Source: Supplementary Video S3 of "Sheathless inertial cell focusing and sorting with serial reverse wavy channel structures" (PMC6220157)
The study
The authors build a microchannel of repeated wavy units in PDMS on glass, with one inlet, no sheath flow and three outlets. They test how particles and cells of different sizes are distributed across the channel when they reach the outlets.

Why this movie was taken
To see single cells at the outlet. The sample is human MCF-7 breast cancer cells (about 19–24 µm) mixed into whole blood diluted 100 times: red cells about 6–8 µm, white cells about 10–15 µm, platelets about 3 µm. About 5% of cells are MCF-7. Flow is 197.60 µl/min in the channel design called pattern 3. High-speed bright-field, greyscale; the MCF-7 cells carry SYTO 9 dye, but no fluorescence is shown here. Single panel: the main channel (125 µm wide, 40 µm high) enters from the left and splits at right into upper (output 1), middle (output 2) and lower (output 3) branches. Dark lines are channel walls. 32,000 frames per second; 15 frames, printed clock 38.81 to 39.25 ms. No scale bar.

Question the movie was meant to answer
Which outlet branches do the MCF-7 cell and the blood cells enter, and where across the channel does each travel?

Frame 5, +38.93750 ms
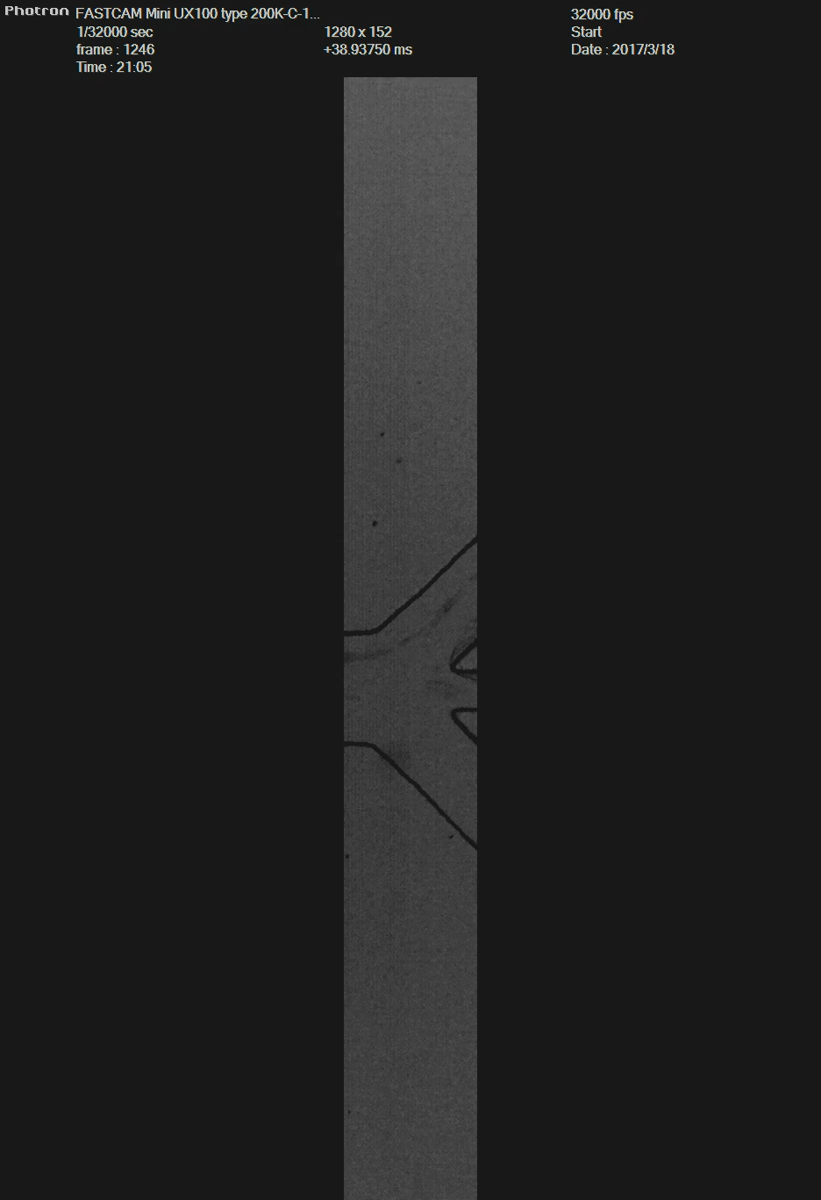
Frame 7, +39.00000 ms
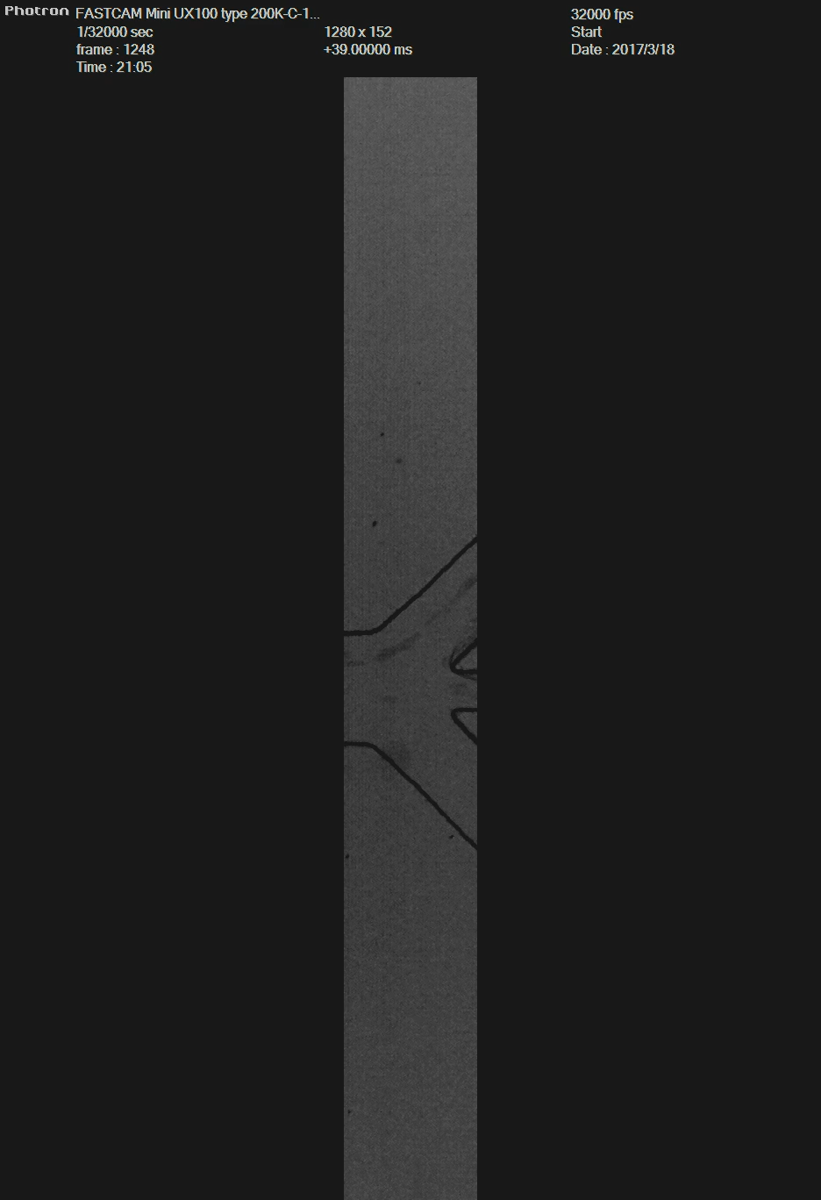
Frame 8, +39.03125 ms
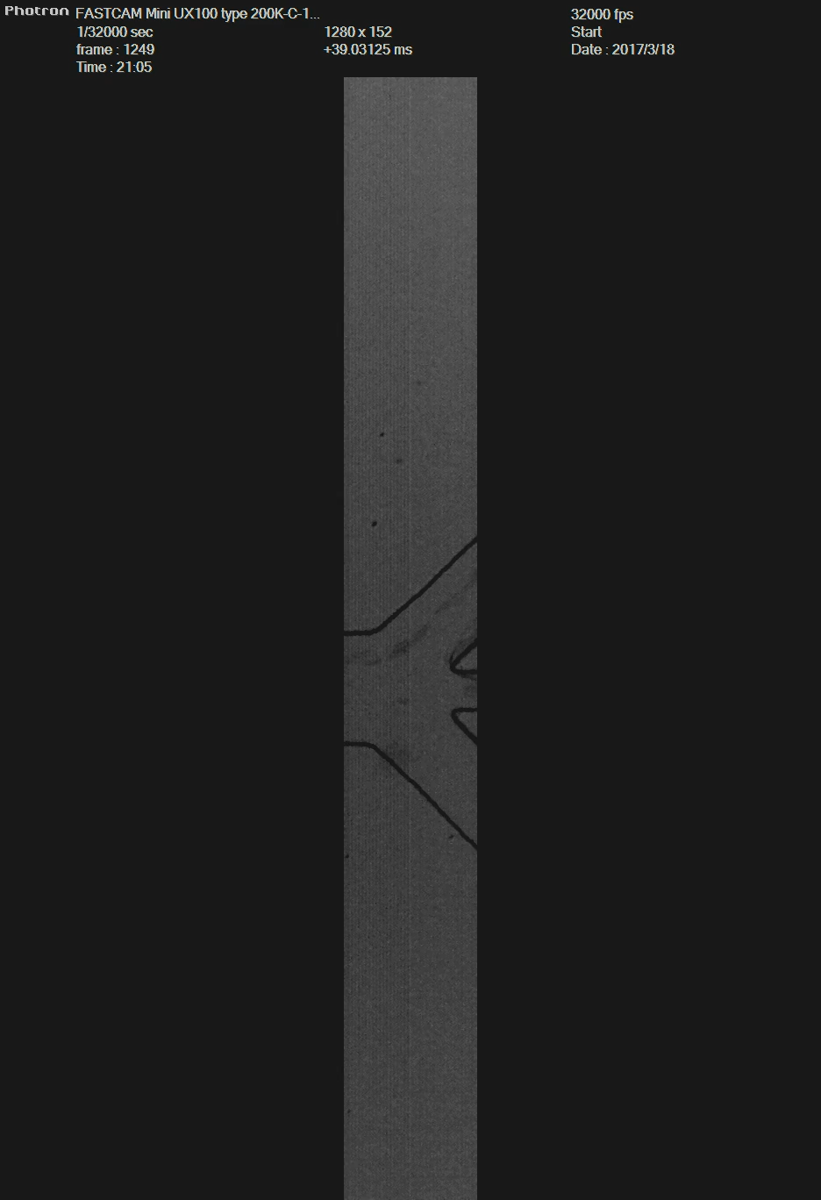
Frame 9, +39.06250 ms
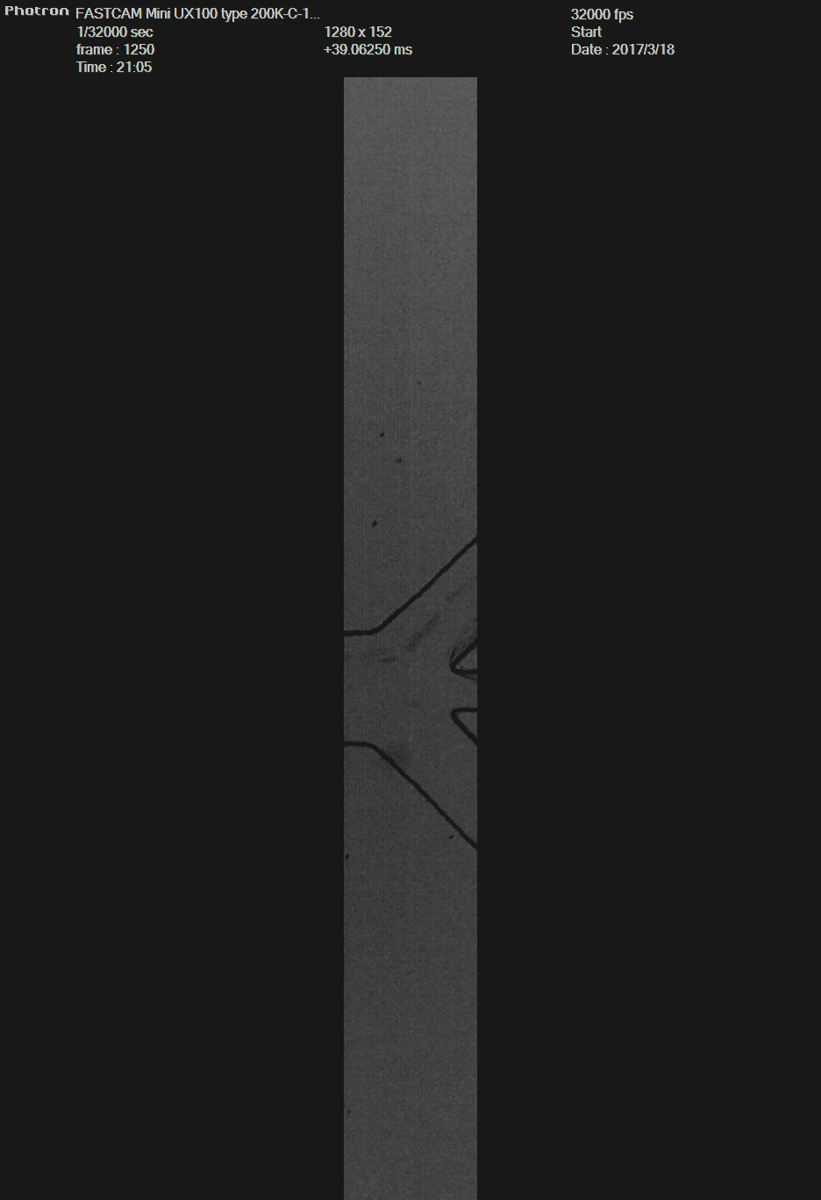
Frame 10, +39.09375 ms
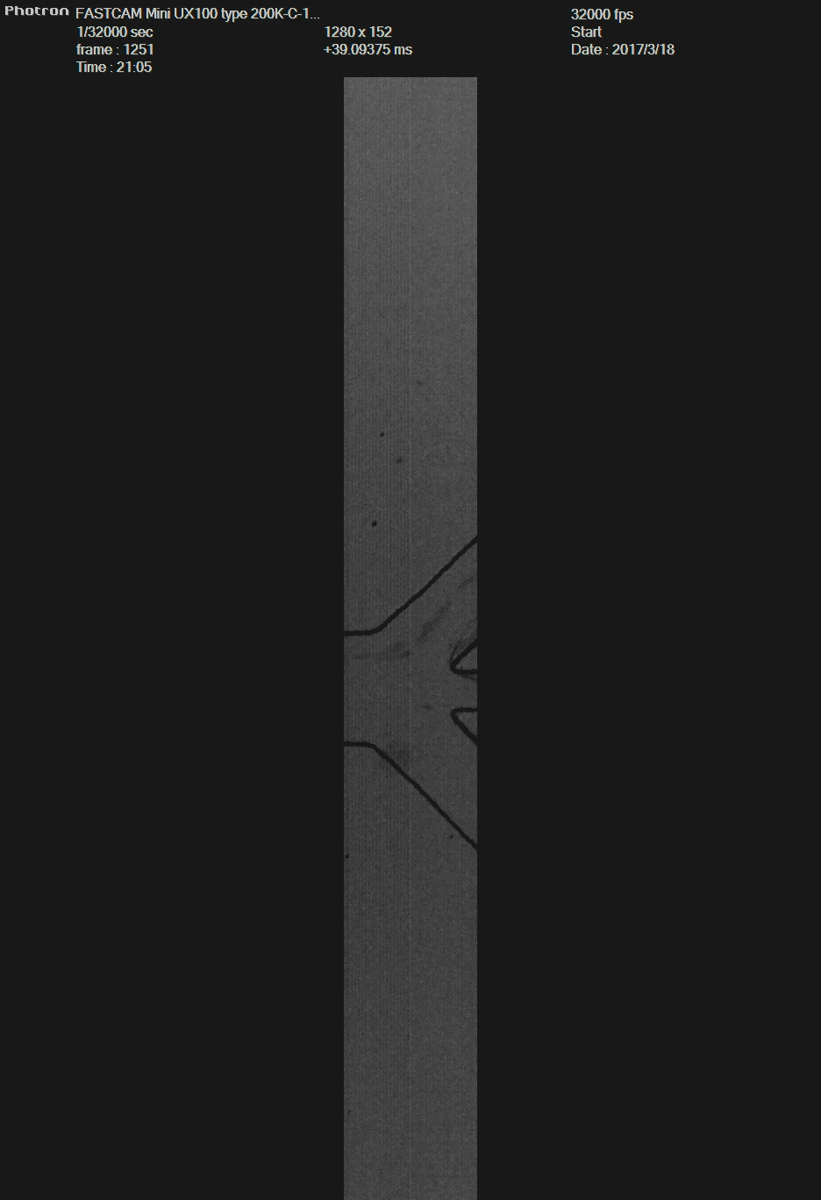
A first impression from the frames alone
Output 2 seems to capture only a narrow central band of flow, narrower than an equal third. Seen: a small cell first noted about 12 µm below the midline drifted outward as the flow fanned out, reached the lower divider and entered output 3. A small cell about 22 µm above the midline was lost to output 1. Established: if flow were uniform across the width and split equally, the middle third would reach about 21 µm either side; a profile slower near the side walls would narrow this somewhat. Inference: on the lower side the dividing surface lay less than about 12 µm from the midline at that cell's height. The middle mouth, about 40 µm wide, is much narrower than either outer opening, so higher resistance could explain this. A body about 20 µm wide and 5 µm off centre would then have an edge close to or beyond the dividing surface. Small position errors could cost MCF-7 recovery while keeping output 2 free of blood cells.

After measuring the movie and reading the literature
Middle outlet draws only a thin central stream
In this cell sorter the one small cell passing about 12 µm below the centre line missed the middle exit, which fits a middle exit built narrower than its neighbours and taking less than a third of the flow.

What is missing comes first: nobody measured how the flow divides here. No tracer beads mark the dividing streamlines and no outlet volumes are given. The movie offers one clean cell.

That cell is real. Of all small cells detected in the straight section, only one lies near the middle below the midline (the detector found 200 of 200 injected cells). It is 11.9 µm below where the channel is still straight, or 9.6 µm if the clipped first view is used. It then slides down the outer face of the lower divider into output 3. Placement error is 0.4 µm. A second small cell, beside the large body, mirrors it above the midline and leaves by output 1. It is 16.0 µm off where the lower cell is 14.4 µm off, but the body may have pushed it. The reader's 22 µm for this cell was read after the flow had fanned out.

In a laminar 125 × 40 µm duct, the central third of the flow reaches 16.9 µm either side. The lower cell lay inside that and still missed the middle. The ordinary explanation is design: the branches are 80, 45 and 80 µm wide, and a serpentine seen in Fig. 1a makes the middle one about as long as the others (hand estimate). Those numbers predict 16% of the flow and a band of ±8.2 µm.

The paper's own beads show that prediction is too narrow. 15 µm beads centred 9.5 µm off still enter the middle in pattern 3. In pattern 2 the same beads split between the upper and middle exits at Re 30, and at Re 40, centred about 15 µm off, go mainly to the upper. So the edge is about 10–15 µm out, less than an equal third but not as tight as the widths alone suggest. S1 and S2 have no particles in the deciding range.

The reader's warning about a large body's edge fails: beads with edges near 17 µm still go to the middle. The position of the centre seems to matter. No MCF-7 cell was seen to be lost, so any link to the reported losses is untested; the authors blame cell–cell interaction. Stuck cells on the dividers may also narrow the mouth.

That outlet resistance shifts dividing streamlines and size cutoffs is already published for a related device (PMC7142704). What remains new is a rough number for this one sorter, of modest interest.

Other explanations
1. Equal split, cell does not follow fluid. Against: hand-estimated Stokes number about 0.04; it would need about 5 µm of outward drift over about 100 µm. About 7%.

2. Split displaced upward, so only the lower edge is close. For: one lower cell cannot exclude it. Against: the flank cell above left by output 1 from a similar distance (16.0 µm against 14.4 µm at the same x), and pattern-2 beads about 15 µm above go to output 1. Caveat: the body may have pushed the flank cell. About 8%.

3. Mouth narrowed by stuck cells. For: S2 shows bright deposits on both dividers, and the main movie shows texture on the upper one. Not tested for this recording. About 25% as a contributor, 5% as sole cause.

4. Measurement artefact. Against: ten-frame track and 0.4 µm error. About 2%.

5. The reader's consequence, that an EDGE beyond the dividing surface endangers a large cell. Not supported: pattern-3 15 µm beads centred 9.5 µm off have edges at about 17 µm and still go to output 2. The weaker form, that a few µm of CENTRE shift diverts large particles, is supported for 15 µm beads by patterns 1 and 2 but untested for MCF-7 cells.

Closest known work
Nearest opened: PMC7142704 (passages), a co-flow inertial device. It states that raising the outlet resistance ratio moves the streamlines separating side-outlet and main flow, and changes the flow fraction and size cutoff. Same principle; different device; resistance varied on purpose.

PMC6220157 (source, opened): gives the widths and bead positions from which the band can be worked out.

PMC5002493 (search result only, not opened): simulations of asymmetric pinched flow with varied outlet flux ratio. PMC10767057 (search result only): red cell partitioning at a bifurcation under varied flow ratios.

Left as new: only a numerical estimate of the middle outlet's capture band for this one device.

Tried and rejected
Unmasked tracking of the flank cell jumped to the body; replaced by a masked track. A 'cell-free' tracker control in frames 1–4 drifted onto the body; replaced by injected cells. Peak-darkness counts were dominated by noise and the body; replaced by blob detection with injection. Flow into output 2 from body speed was dropped because the body is cut by the image edge. The prediction of ±8.2 µm as the actual band was dropped: bead positions contradict it. S1 and S2 streaks leave a gap from 5 to 24 µm.

